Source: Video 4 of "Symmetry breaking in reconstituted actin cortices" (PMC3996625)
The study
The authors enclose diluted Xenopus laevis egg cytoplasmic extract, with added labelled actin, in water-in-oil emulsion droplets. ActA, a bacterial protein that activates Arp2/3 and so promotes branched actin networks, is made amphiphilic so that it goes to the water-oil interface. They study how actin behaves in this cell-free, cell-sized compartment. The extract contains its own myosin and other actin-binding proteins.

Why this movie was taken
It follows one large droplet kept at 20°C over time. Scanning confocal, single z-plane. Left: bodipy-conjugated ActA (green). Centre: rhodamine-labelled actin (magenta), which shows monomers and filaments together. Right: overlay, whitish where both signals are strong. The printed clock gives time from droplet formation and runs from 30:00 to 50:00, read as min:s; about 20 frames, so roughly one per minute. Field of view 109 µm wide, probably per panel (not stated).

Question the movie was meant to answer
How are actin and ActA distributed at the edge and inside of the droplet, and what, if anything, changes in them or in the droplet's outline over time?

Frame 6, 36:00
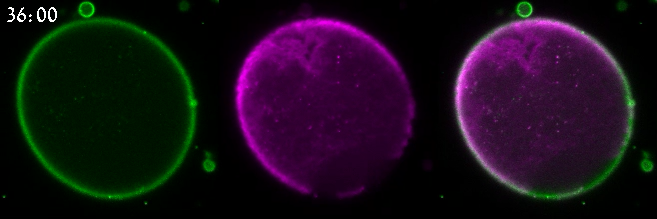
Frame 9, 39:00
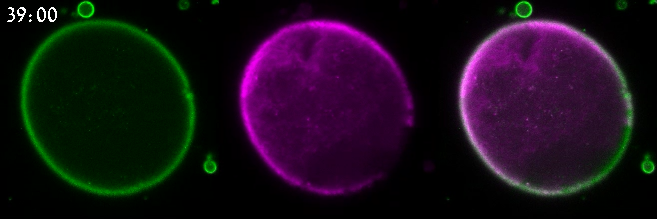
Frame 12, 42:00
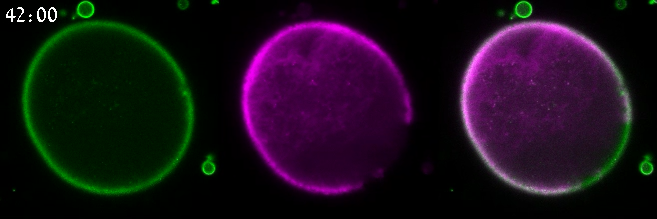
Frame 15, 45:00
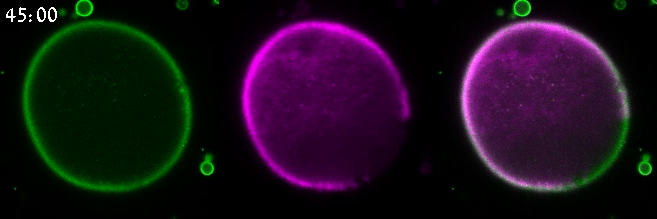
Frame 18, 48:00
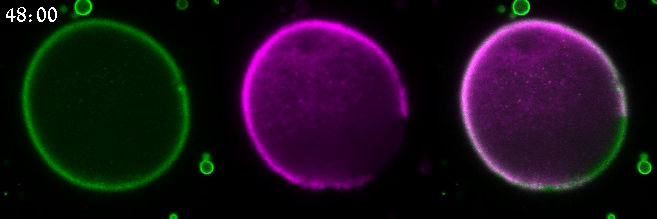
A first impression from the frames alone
ActA-coated interface stays largely free of dense actin for many minutes, as if refractory. Seen: ActA remains continuous through the gap, yet the stretch beside the abrupt edge stays without a dense actin layer to 50 min, apart from faint late specks. The other side regrows a thin layer on similarly ActA-coated interface. Known: ActA activates Arp2/3, which needs a pre-existing filament to branch from. Inference: the bare stretch may lack primer filaments, free Arp2/3 or active ActA, or new filaments may be removed as fast as they form. Growth mainly next to existing cortex would fit a need for primers, so gap refilling could be an autocatalytic front rather than uniform nucleation.

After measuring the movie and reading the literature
Bare ActA-coated edge opposite the actin cap
In the one droplet filmed, a stretch of edge keeps its actin-nucleating protein but carries no dense actin for about 13 minutes, while two other gaps in its actin shell refill within about 2 to 5 minutes; why they differ is untested.

The cause of the bare arc cannot be tested with this movie, and one test I ran on my preferred cause came out against it. The observation itself is sound.

In the single droplet filmed, the shell tears at the lower right from about 32 min and both sides pull away, at up to about 2 µm/min early on. At 20-45° the edge/interior actin ratio falls from 1.4 to about 0.6 and no cortical peak is seen until about 49 min, while ActA stays at 90-97 against 96 before. That is about ten times the published 73 s recovery half-time of bleached cortex. It is not bleaching or focus loss.

"Refractory" is too strong. Two of three gaps refill fast: the top-left one within 2 min, the bottom one in about 1-5 min. Weak specks appear in the slow arc at 50 min, one of them 8.6 µm from any earlier actin.

The reader's autocatalytic-front idea gets mixed results. For it: 27 of 28 cortex components lie within 1.5 µm of earlier actin, and the lower side of the gap advances twice, at about 3 and 3.7 µm/min. Against it: the lower side retreats in between; the upper, dense edge never advances after 39 min and slides back from 13° to 9°; and in Video 2 some 14 of 121 components appear isolated. I had first written that edges are not growth fronts; that holds for one of two edges only.

The need for primer filaments is established knowledge for WASP-type activators (PMC7707826), but it is not shown here. Bins that refilled fast had as little residual actin as bins that stayed bare, although that test is weak. Actin inside the droplet is also dimmer on the bare side (52 to 28 units), so local shortage may contribute.

The best account is the ordinary one: contraction-driven flow clears the rear of a polarising cortex, and re-covering is slow and patchy. Videos 2 and 3 show the same polarity, without an ActA channel. The source paper plots the main fact: ActA flat while actin is capped (Fig 2A, N=32), caps lasting for hours, ActA in excess. It describes the top detachment of this movie but not the lower gap. What is left is a small untested detail from one droplet: unequal refilling of three gaps and unequal behaviour of the two edges of one.

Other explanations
(a) Local shortage of actin or Arp2/3 opposite the cap (0.3, may co-act): just inside the bare arc signal falls 52 to 28, near the cap it rises 88 to about 110. Against: the bottom stretch beside the gap reaches ratio 2.4 meanwhile; some dimming is lost out-of-focus cortex.
(b) ActA lost or inactive (0.1): amount unchanged; ActA FRAP recovers evenly; activity unmeasured. Fig 4-fs1 shows lower ActA off the cap in a strongly deformed droplet, which goes against 'ActA always flat' but is not what this movie shows.
(c) Thin film removed as fast as made (0.2): no peak at this resolution; a sparse film over free monomer cannot be excluded.
(d) Phototoxicity (0.1): noted by the authors; does not explain why only this arc.
(e) Autocatalytic front from existing cortex (0.35 as the way regrowth proceeds): for, 27 of 28 components adjacent and two front-like bouts on the lower side; against, upper edge static or retreating in the same gap, one isolated patch at 50', and 14 of 121 isolated in Video 2.
(f) Focus or optical artefact (<0.05).

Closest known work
PMC3996625 (source, opened) is nearest: long-lived actin-poor, ActA-coated interface opposite a cap, explained by contraction and flow. Left over: the unequal refill times of three gaps in one droplet and the unequal behaviour of the two edges.
PMC7707826 (opened): WASP-type activators need a preformed filament; yeast Wsp1/Dip1, not ActA droplets.
PMC2738636 (opened): ActA bead shells crack to one side; notes autocatalytic nucleation might bias assembly to existing actin; no myosin-driven gap.
PMC7173961 (opened): low ActA at droplet interface and network centring; no gap refilling in passages read.
PMC13639344 (opened, keyword search): no ActA gap result found.
PMC4110400 (title and opening only): nucleators of the cell cortex.

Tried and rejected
Withdrawn after checking: my claim that cortex edges do not act as growth fronts (true for the upper edge, false for the lower), and that remnants predict refilling. Also rejected: ActA loss, bleaching and saturation. First ring fit was disturbed by attached droplets and replaced. First Video 2 fit failed and was redone. Per-minute flow values on the lower side are noisy, with one outlier of -4.7°, so averages are used. The patch at 36' looks detached from the bottom edge but lies on a faint remnant, so it does not count as isolated. Searches found no paper on refilling of ActA-coated gaps.

